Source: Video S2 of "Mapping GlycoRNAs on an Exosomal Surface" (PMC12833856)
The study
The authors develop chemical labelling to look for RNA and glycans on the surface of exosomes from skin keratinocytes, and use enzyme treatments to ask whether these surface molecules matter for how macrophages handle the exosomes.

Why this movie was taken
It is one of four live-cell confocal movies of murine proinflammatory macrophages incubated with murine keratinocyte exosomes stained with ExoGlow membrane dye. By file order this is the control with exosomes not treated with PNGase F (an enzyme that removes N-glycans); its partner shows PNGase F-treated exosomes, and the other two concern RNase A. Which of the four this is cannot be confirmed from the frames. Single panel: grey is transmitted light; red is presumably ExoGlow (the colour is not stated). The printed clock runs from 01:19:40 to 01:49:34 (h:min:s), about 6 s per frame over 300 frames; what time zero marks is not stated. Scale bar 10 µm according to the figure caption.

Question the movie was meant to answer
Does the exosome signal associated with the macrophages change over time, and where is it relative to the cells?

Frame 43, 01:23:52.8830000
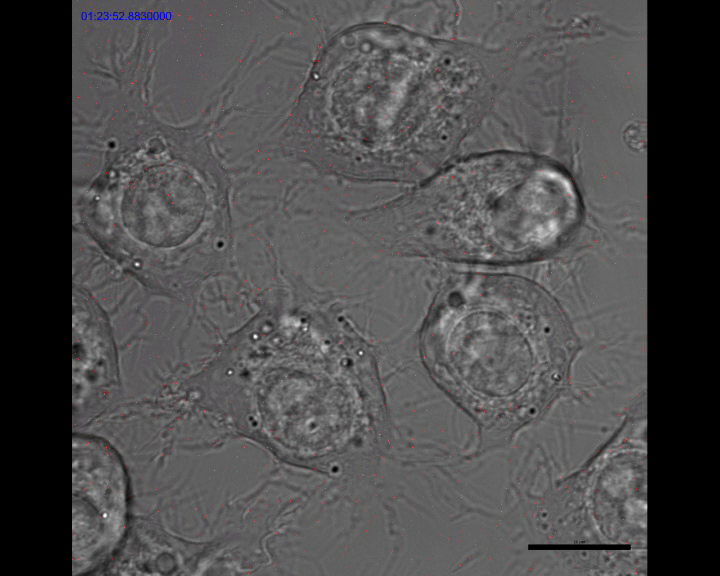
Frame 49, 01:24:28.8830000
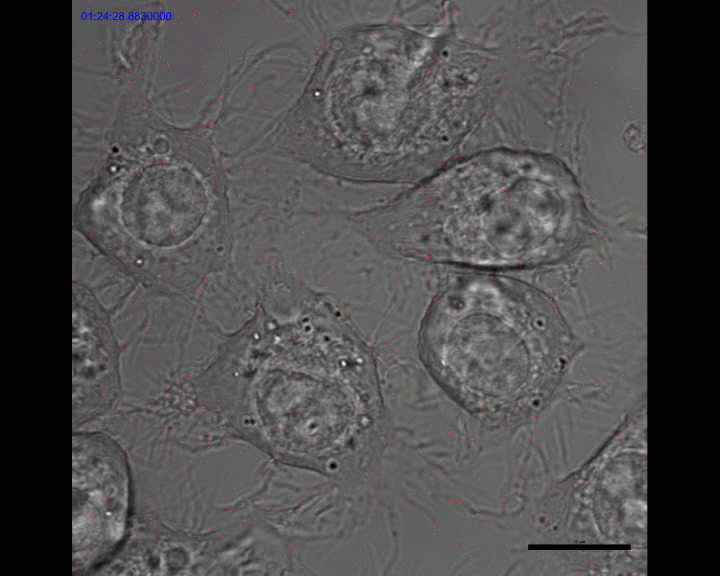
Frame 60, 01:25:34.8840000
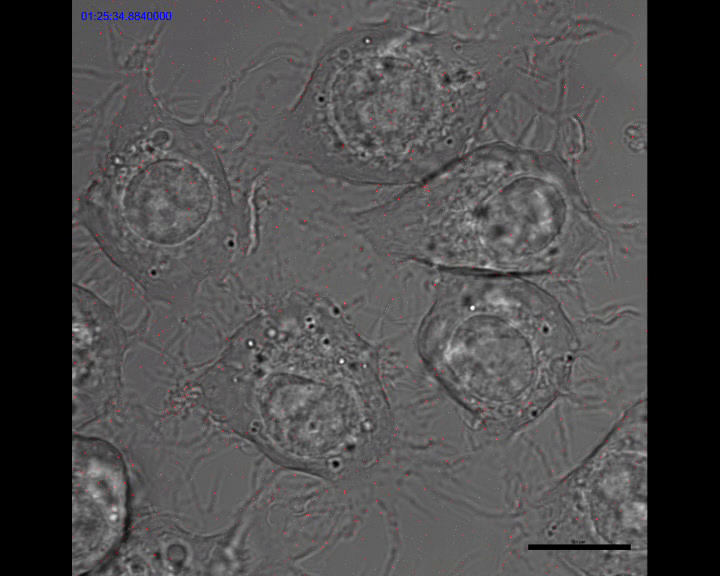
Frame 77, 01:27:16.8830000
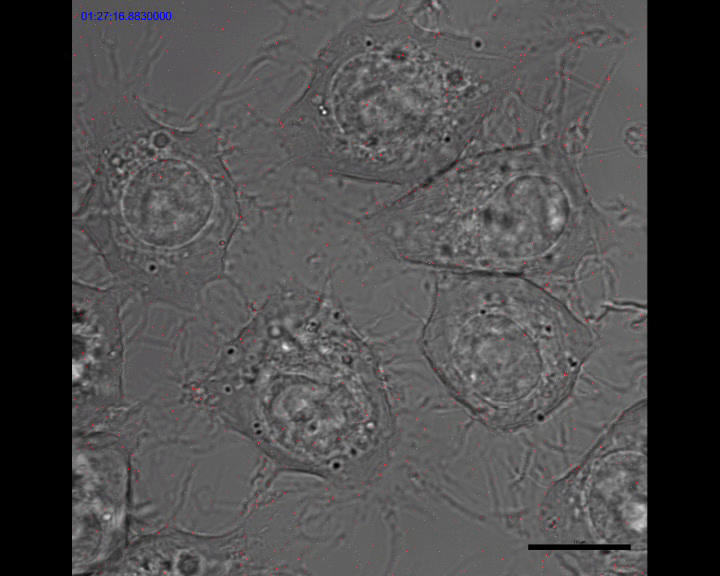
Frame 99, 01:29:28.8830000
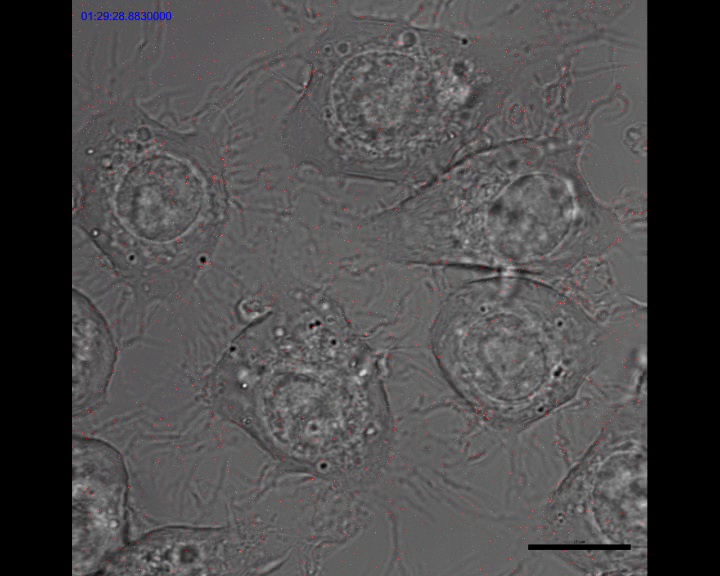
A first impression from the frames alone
Cell-associated ExoGlow is nearly absent at clock 01:19-01:23, then climbs several-fold within about ten minutes. Seen: the dye is sparse in the first minutes, begins to trace margins near 01:24, outlines several cells by 01:25:34 and peaks near 01:32, about fourfold above the first minute by the notes' measurement. The substrate fibres stay sharp through this rise, so the later focus change does not explain it. Inference: if the clock counts from exosome addition, a lag of over 80 min followed by a fast rise is not simple diffusion-limited binding. It could mean settling of vesicles or aggregates, slow dye transfer, newly exposed receptors, or exosomes added much later than time zero. Nuclei and open substrate also brighten, so part of the rise is diffuse.

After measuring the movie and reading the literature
Exosome dye builds up on macrophages within minutes
Red exosome dye rises about fivefold over 13 minutes around macrophages and on the glass between them, and the paper already plots this same curve as its measure of exosome uptake.

Three tests this claim needs cannot be run: the time of exosome addition, the gain log, and a cell-free or dye-only well. The one specificity test possible here came out against the wording. In this movie the rise is not confined to cells: 456 of 460 tiles brighten, and the smoothest ones, mostly glass, rise from 0.37 to 1.76, as much as textured ones.

The rise itself is real. Mean red signal grows about fivefold to a peak at frame 128, in 5 of 5 macrophages measured and also over 5 of 5 nuclei. Averaged maps show puncta first, then outlines of cells and processes. It does not begin at 01:24: it climbs from frame 1 and steepens. Sharpness between cells does not follow the rise, though it follows the later fall. Depth was not measured, so a plane drifting towards the glass could contribute.

The four movies separate cleanly. Signal rises in 2 of 2 untreated movies and in 0 of 2 treated ones, with one field each. In S4 the rise is strongly cell-linked: textured tiles end at 3.30, smooth ones at 0.42, with rings rising in 3 of 3 cells. S4 does not share the glass-wide rise seen here, so that feature stands on one movie.

The 80-minute lag rests on the printed clock alone. The supplement gives 29.54 min for the end of the assay and this clip lasts 29 min 54 s. An acquisition offset is the simplest reading, but that is inference, because the Methods do not date the addition. The reader's own option, exosomes added much later than time zero, fits; new receptors or a true delay are not needed.

The paper reports the rise. Fig 4B contains this movie's trace: points read from it match my curve at r = 0.993, dips included. Fig S14B plots the RNase A pair. Fig 4B ends at frame 150; by the last 20 frames the file has fallen to 0.37 of peak, probably largely through focus (inference).

What remains untested is cause. Outlines in a single plane do not distinguish bound vesicles, dye in the membrane, or uptake. Dye can reach cells without vesicles (PMC5699187). Fig S12 shows equal labelling after PNGase F, which makes under-labelling an unlikely reason for the dark PNGase F movie; I saw no equivalent for RNase A. A dye-only well with logged addition would settle it. As a discovery this is the paper's intended readout.

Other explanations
Rivals 1 and 3 can act together with the best explanation, so figures do not sum to 100%. 
1. Dye passing into the plasma membrane, from vesicles or from protein and lipoprotein, as main source of the outlines: about 45%. For: continuous outlines in 2 of 2 untreated movies; known for related dyes. Against: no rise in 2 of 2 treated movies, though treatment or washing may change dye carry-over; Fig S12 shows equal bead labelling after PNGase F (98.5 and 98.3%), with no RNase A equivalent seen. Untested. 
2. A true 80-minute delay, receptor exposure or late settling: about 5%. For: printed clock only. Against: rise already under way at frame 1; S4 also starts dark; assay time equals clip length. Not excluded. 
3. Focal plane drifting towards the glass, or gain, as main cause of the rise: about 15%. For: 456 of 460 tiles and 5 of 5 nuclei rise, focus does change in the clip. Against: sharpness does not track the rise (r = -0.14); S4 stays cell-linked. Depth was not measured. Focus change is the likely cause of much of the later fall (r = 0.78; inference). 
4. Settling of labelled vesicles or aggregates onto glass, alongside cell binding: about 30% as a contributor. For: glass rises 0.37 to 1.76 in the main movie. Against: smooth tiles reach only 0.42 in S4.

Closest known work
Nearest: PMC12833856 (source, opened): same movie and same curve, Fig 4B. Nothing in the rise itself is left as new; only its presence on glass, its steepening and the unplotted fall after frame 150 are uncommented on in the passages read. 
PMC5699187 (opened): lipophilic dye reaches cells from proteins and lipoproteins without vesicles. Same concern; differs in dyes (PKH67, CellMask), cells and having dye controls. 
PMC7768372 (opened): states that lipophilic dyes may diffuse to other membranes; protein-tagged vesicles are perinuclear in Huh-7 over hours, not outlines. 
PMC7034238 (opened): DiI-labelled bacterial vesicles enter dendritic cells within 30 min, slower in others. Similar time scale; different vesicles, fixed time points. 
PMC11428929 (search result only, a check, not opened): ExoGlow-labelled vitreous vesicles and macrophages.

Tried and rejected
80-minute lag: not supported, not strictly excluded. Abrupt onset at 01:24: rejected. Transmitted-light crosstalk: not supported. Cell-specific rise in the main movie: tested by tile and came out against. Focus as cause of the rise: sharpness test negative, but depth unmeasured. The same measures find an obvious positive in S4 and none in S1 or S3. Limits: hand-placed circles and boxes, no cell tracking; smooth tiles may hold thin processes; S4 open-glass box gave 0.01 to 0.49, so S4 glass rises too. One memory failure was rerun. No clock shows in the other movies' corner viewed.

